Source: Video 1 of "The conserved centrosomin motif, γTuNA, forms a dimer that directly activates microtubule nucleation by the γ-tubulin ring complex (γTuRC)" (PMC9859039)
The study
The authors test how γTuNA, a short conserved domain of the centrosomal protein Cdk5rap2, affects microtubule nucleation by the γ-tubulin ring complex (γTuRC), using Xenopus laevis egg extract and purified components.

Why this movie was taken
It is the live-imaging version of a bead assay. Micron-scale magnetic beads coated with wild-type Xenopus γTuNA were incubated in egg extract, pulled down and washed. They were then placed on a passivated coverslip coated with an antibody to Mzt1, a γTuRC subunit, meant to hold beads carrying γTuRC. After a wash, a mix of 15 µM tubulin (5% Cy5-labelled) and 1 mM GTP was added, just before TIRF imaging at 18–20°C. There are no cells. Single panel; the magenta signal is taken to be the Cy5-tubulin, the only label described. The bead itself is not labelled. The printed clock runs from 0 to 890 s; the frame interval is not stated. Scale bar 5 µm according to the matching figure; the video caption gives no value.

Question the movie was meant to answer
After exposure to extract and washing, do γTuNA-coated beads have any effect on microtubule formation around them, and if so, where and when?

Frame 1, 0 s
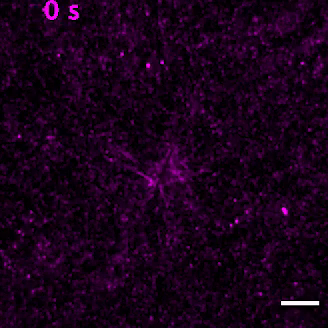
The system is a minimal, cell-free stand-in for a microtubule-organizing centre. αβ-Tubulin with GTP polymerizes into microtubules, but starting a new one is slow. In cells, γTuRC lowers that barrier by presenting a ring of γ-tubulins as a template, capping the minus end while the plus end grows. Isolated γTuRC is known to be a rather weak nucleator, and Cdk5rap2's γTuNA domain binds it. Here a γTuNA-coated bead may have captured γTuRC, and perhaps other factors, from egg extract. With the extract washed away, only what stayed on the bead or coverslip can act on the added tubulin, so the test is whether microtubules form around the bead rather than throughout the solution.

Polymerization has apparently already begun: a few faint Cy5-tubulin filaments, the longest roughly 5 µm, radiate from one small focus with a dim centre, probably the unlabelled bead. Tubulin was added before the clock started, so zero is not the onset of assembly. Elsewhere tubulin appears only as diffuse speckle and scattered puncta, without clear filaments, which favours local nucleation. Capture of preformed microtubules remains possible, and neither γTuRC nor filament polarity is visible.

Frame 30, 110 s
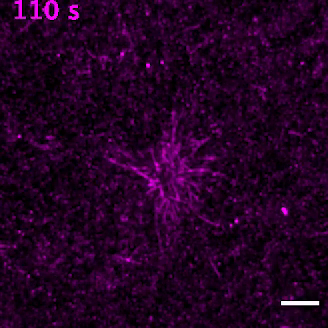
Microtubule assembly is now strongly concentrated on the bead, which is acting as an organizing centre. The sparse focus has become a dense aster around the dim centre. Several filaments lengthen outward, the longest now reaching roughly 8–10 µm from the centre, while short new ones keep appearing close to the bead, especially on the sides that were nearly bare. This staggered appearance suggests that nucleation sites fire over time and their microtubules then elongate, probably at outward plus ends. It weakens the idea that the bead mainly captures preformed microtubules, although some filaments may simply have entered the thin TIRF layer.

The rest of the coverslip is no longer free of filaments. A few short microtubules appear away from the bead, and below it a small cluster radiates from one punctum. They may come from spontaneous nucleation, or from γTuRC that left the bead and was caught by the Mzt1 antibody; the tubulin signal cannot distinguish these. They remain far sparser than the aster.

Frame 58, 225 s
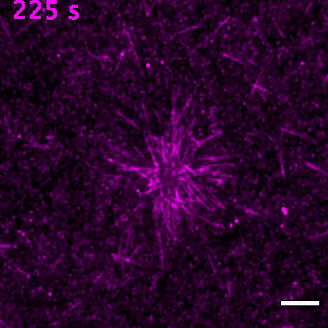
The bead's microtubules are now mainly elongating, while more filaments fill the gaps between them, so the aster becomes larger and denser on nearly all sides. Growth is gradual: several outer ends, above, below and to the lower right, advance roughly 2–3 µm over 115 s, or about 1–2 µm/min. That rate is plausible for plus-end growth of pure tubulin at this cool temperature and suggests that bead factors are needed mainly to start filaments, with soluble GTP-tubulin sustaining them. The longest now reach about 11–12 µm from the centre. I see no coordinated shrinkage; the long oblique filament on the left fades late, which could be depolymerization, swinging or leaving the TIRF layer.

Away from the bead, microtubules also become more common and longer, including a small cross-shaped cluster at upper right. Free tubulin is therefore competent to assemble elsewhere, or a few active nucleators sit on the coverslip. Bead-associated assembly remains far denser, supporting local nucleation, though without a control bead its cause is not established here.

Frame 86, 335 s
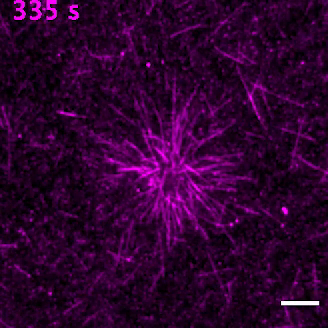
The bead's aster is still expanding, mainly because existing microtubules keep elongating. Several outer ends above, to the upper right and to the right advance about 2 µm in 110 s, roughly 1.2 µm/min, and the clearest long filament now reaches about 13 µm from the centre. This rate is similar to the last interval, so free tubulin is probably not yet limiting. Growth is not uniform: the bright filament to the left barely extends, perhaps paused or tilted out of the TIRF layer. Filaments also fill the lower-left gap, consistent with continued nucleation on the bead.

Off the bead, two processes mix. The upper-right cross extends an arm by several micrometres, indicating growth in place. Beside it, a microtubule about 7 µm long appears within one 5 s step at 300 s, far too fast for growth, so it probably landed from solution; its upper end then lengthens by roughly 0.7 µm. Left of the aster, one of about 3–4 µm appears almost as abruptly near 250 s. In a purified γTuRC assay, microtubules that formed in solution and landed were recognised by just such sudden appearance (PMC7280788). Background filament number therefore overstates nucleation on the coverslip, whereas the aster's gradual radial extension still fits growth from the bead.

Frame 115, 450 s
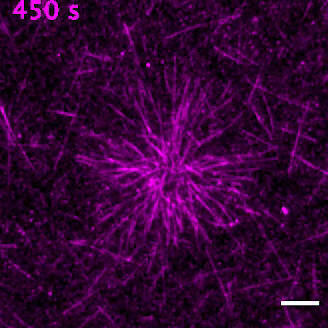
The bead continues to act as a stable organizing centre, but its long microtubules no longer elongate together. The upright filament above the bead gains about 2 µm to reach roughly 15 µm from the centre by about 390 s, then its visible end stops; a long downward filament stays near 14 µm throughout. Neither shrinks, so these ends may be paused, held against the surface or rising out of the TIRF layer. Elsewhere expansion goes on: the group on the left advances nearly 4 µm, possibly because filaments also enter the TIRF layer, and tubulin signal in the outer aster rises at least as fast as before, so GTP-tubulin is probably not yet limiting. New filaments make the lower-left sector denser, so nucleation there probably continues, though crowding hides individual starts. The aster neither collapses nor drifts, so its microtubules appear anchored at the bead, as γTuRC-capped minus ends would be.

Off the bead, the microtubule that landed near the upper-right cross leaves within a single 5 s step at 385 s, exposing a fainter filament along its lower part. Losing about 7 µm in 5 s outpaces depolymerization, about 40 µm/min for brain microtubules at 30 °C (PMC4933209), so it probably detached. Another lands at far left near 365 s. Other background microtubules lengthen or newly appear, still far more sparsely than in the aster.

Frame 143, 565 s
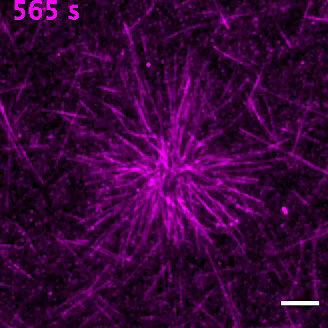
The bead's microtubules keep elongating, but unevenly, while the centre stays anchored and crowded. Outer ends to the right and lower left advance about 1–2 µm in 115 s, up to roughly 1 µm/min. That is at most slightly slower than before, so GTP-tubulin still supports growth. The left group gains only about 1 µm, so its earlier 4 µm advance probably did include filaments entering the TIRF layer. The upper-left sector fills in, but crowding hides whether these filaments are newly nucleated.

Away from the bead, the long filament far below gains about 2 µm at its outer end. It looks like a ray of the aster but traces back to a short background microtubule that lay clear of the aster at 110 s and whose inner end has since grown to meet it, so it was probably not nucleated on the bead. A short microtubule at far left lengthens by about 1.5 µm at both ends. If this is true elongation, its minus end is not capped, favouring spontaneous assembly over γTuRC nucleation there. Another, roughly 7 µm long at lower right, dims, returns and then vanishes within 5 s near 560 s, so it more likely detached than depolymerized. Where background microtubules meet the aster, notably at upper left and below, apparent length overstates the bead's own growth.

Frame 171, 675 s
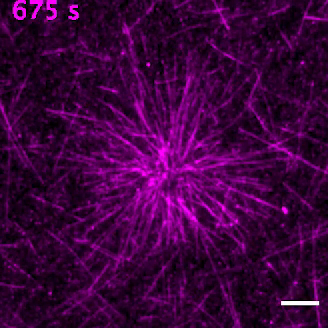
The bead's microtubules keep polymerizing more than 11 minutes into the recording, so the reaction has not reached an assembly plateau. A clear lower-right filament advances by nearly 3 µm in 110 s, about 1.5 µm/min, while a shorter one just above and to the right of the bead gains about 2 µm, or 1 µm/min. This spread resembles earlier intervals, so the slight slowing noted last time probably reflected differences among filaments rather than depletion of GTP-tubulin. The shorter filament may have started later than the long outer ones, consistent with staggered nucleation, but its origin is hidden in the crowded centre.

At upper left, a bead filament extends about 2 µm outward and now nearly aligns with a background microtubule, making what looks like one long ray of two origins. Off the bead, a microtubule to the right lengthens at both ends, again suggesting free ends, and a few short ones appear. The aster remains the dominant, anchored site of assembly.

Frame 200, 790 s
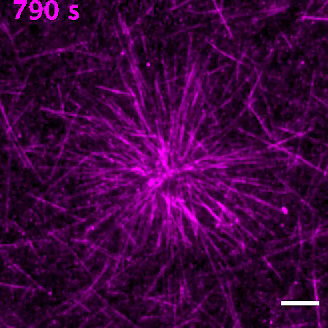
Some of the bead's microtubules are still elongating near their earlier pace 13 minutes in, but the aster as a whole is gaining polymer more slowly. The thin outer end above the bead advances roughly 2.5 µm in 115 s, about 1.2 µm/min, so GTP-tubulin is not exhausted. Other ends gain less (about 1 µm at the far left), some lower-left filaments fade, perhaps by depolymerizing or leaving the TIRF layer, and the aster's tubulin signal rises only about half as fast as in the previous interval. More paused ends, fewer new starts, partial tubulin depletion or dye bleaching could each contribute. Microtubules now bridge part of the dim centre, more likely passing beneath the bead than starting there.

A short background microtubule at upper left shows how separate origins blend. Its end nearest the bead seems to gain about 2 µm, but most of this appears within about 20 s near 750 s, where a fainter filament already lay, while its outer end moves about 0.5 µm or less. That is too abrupt for growth, so a second filament probably settled into line, and the polarity cannot be read. Other background filaments also lengthen, so the aster's margin increasingly mixes microtubules of separate origins, and its core remains the clearest sign of local nucleation.

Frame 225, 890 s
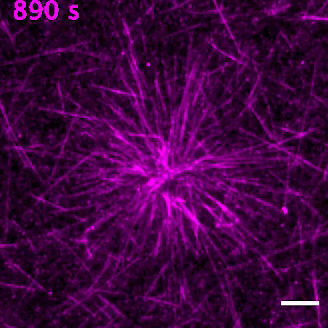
The aster persists to the end of the recording, but its growth has nearly levelled off: its tubulin signal barely rises. The thin end above the bead does not clearly advance, while a filament at upper left gains only about 0.7 µm. These ends may be pausing, undergoing catastrophe or lifting out of the TIRF layer, and dye bleaching may hide a little growth. Complete tubulin depletion seems unlikely, because background microtubules still elongate: one at the upper-left margin gains about 1.7 µm in 95 s, roughly 1 µm/min, and one near the right edge about 1.5 µm before stopping. The upper-left one extends mainly from its outer end, so that is probably its plus end. Partial depletion is still possible.

To the right, a bead filament and an arm of the cross now align into one apparent ray, again mixing origins. At lower left a short, kinked segment appears by about 845 s, probably landing or bending into view.

Across the movie, early, repeated and anchored assembly supports sustained local nucleation on the γTuNA bead. Captured γTuRC is the likely cause, but this movie alone cannot show that without a control bead or γTuRC label.

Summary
In this cell-free system, αβ-tubulin with GTP elongates readily but starts new microtubules slowly, so any local nucleator should determine where microtubules appear. The γTuNA bead, exposed to extract and washed, probably carries γTuRC, whose γ-tubulin ring templates microtubules while capping their minus ends. At 0 s a few short microtubules, up to about 5 µm long, already radiate from the bead. By 110 s they form a dense aster. From 225 to 790 s many of its outer ends advance at roughly 1–1.5 µm/min while filaments fill the gaps, consistent with continued nucleation and elongation from soluble tubulin. Growth is uneven: the upright filament reaches about 15 µm from the centre by about 390 s and then stops. Microtubules away from the bead are sparse at 110 s, then become common, by growth in place and by abrupt arrivals that probably landed from solution. The aster's tubulin signal rises more slowly after 675 s and is nearly level from 790 to 890 s, although some background microtubules still grow, so tubulin is probably not exhausted.

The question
Yes: the γTuNA bead is associated with strong, localized microtubule formation. It begins before or at 0 s, when clear filaments occur only around the bead, and is unmistakable by 110 s. Radial assembly is sustained to about 790 s and the aster then persists to 890 s, with the centre remaining fixed. The movie answers "where" clearly and "when" partly, because onset precedes the first frame. It answers "does γTuNA cause this" only partly: there is one bead, no uncoated or mutant control, and no γTuRC label. A companion movie of the same study, without beads, shows many more microtubules with soluble γTuNA than with buffer, which fits activation of γTuRC but does not test this bead. Gradual outward growth argues against capture of preformed microtubules as the main source. Later background microtubules overlap the aster, so the early frames are the strongest evidence for local nucleation.

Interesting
1. Filaments keep filling the aster's gaps for minutes after the first ones appear. Nucleation sites on the bead may fire stochastically, as single γTuRCs do in purified assays (PMC7280788), perhaps through slow activation. Confidence is moderate, because filaments can also enter the TIRF layer and crowding hides their origins. Three-dimensional imaging of sparsely coated beads with labelled γTuRC would time each start.

2. Small clusters radiate from single spots away from the bead, below it by 110 s and at its upper right by 225 s. They could be γTuRC released from beads and held by the Mzt1 antibody, tubulin aggregates, or chance crossings. Confidence is low. Coverslips without antibody or beads, and γTuRC labelling, would separate these.

3. Some background microtubules appear to lengthen at both ends, such as one to the right between 565 and 675 s, and others arrive fully formed within a few seconds near 250, 300 and 365 s. They may have uncapped minus ends and so have formed spontaneously; in purified assays, landed microtubules had two dynamic ends whereas γTuRC-nucleated ones grew at one (PMC7280788). Confidence is low to moderate, because settling into the TIRF layer mimics growth. Polarity-marked seeds for reference rates, kymographs and a γ-tubulin label would test it.

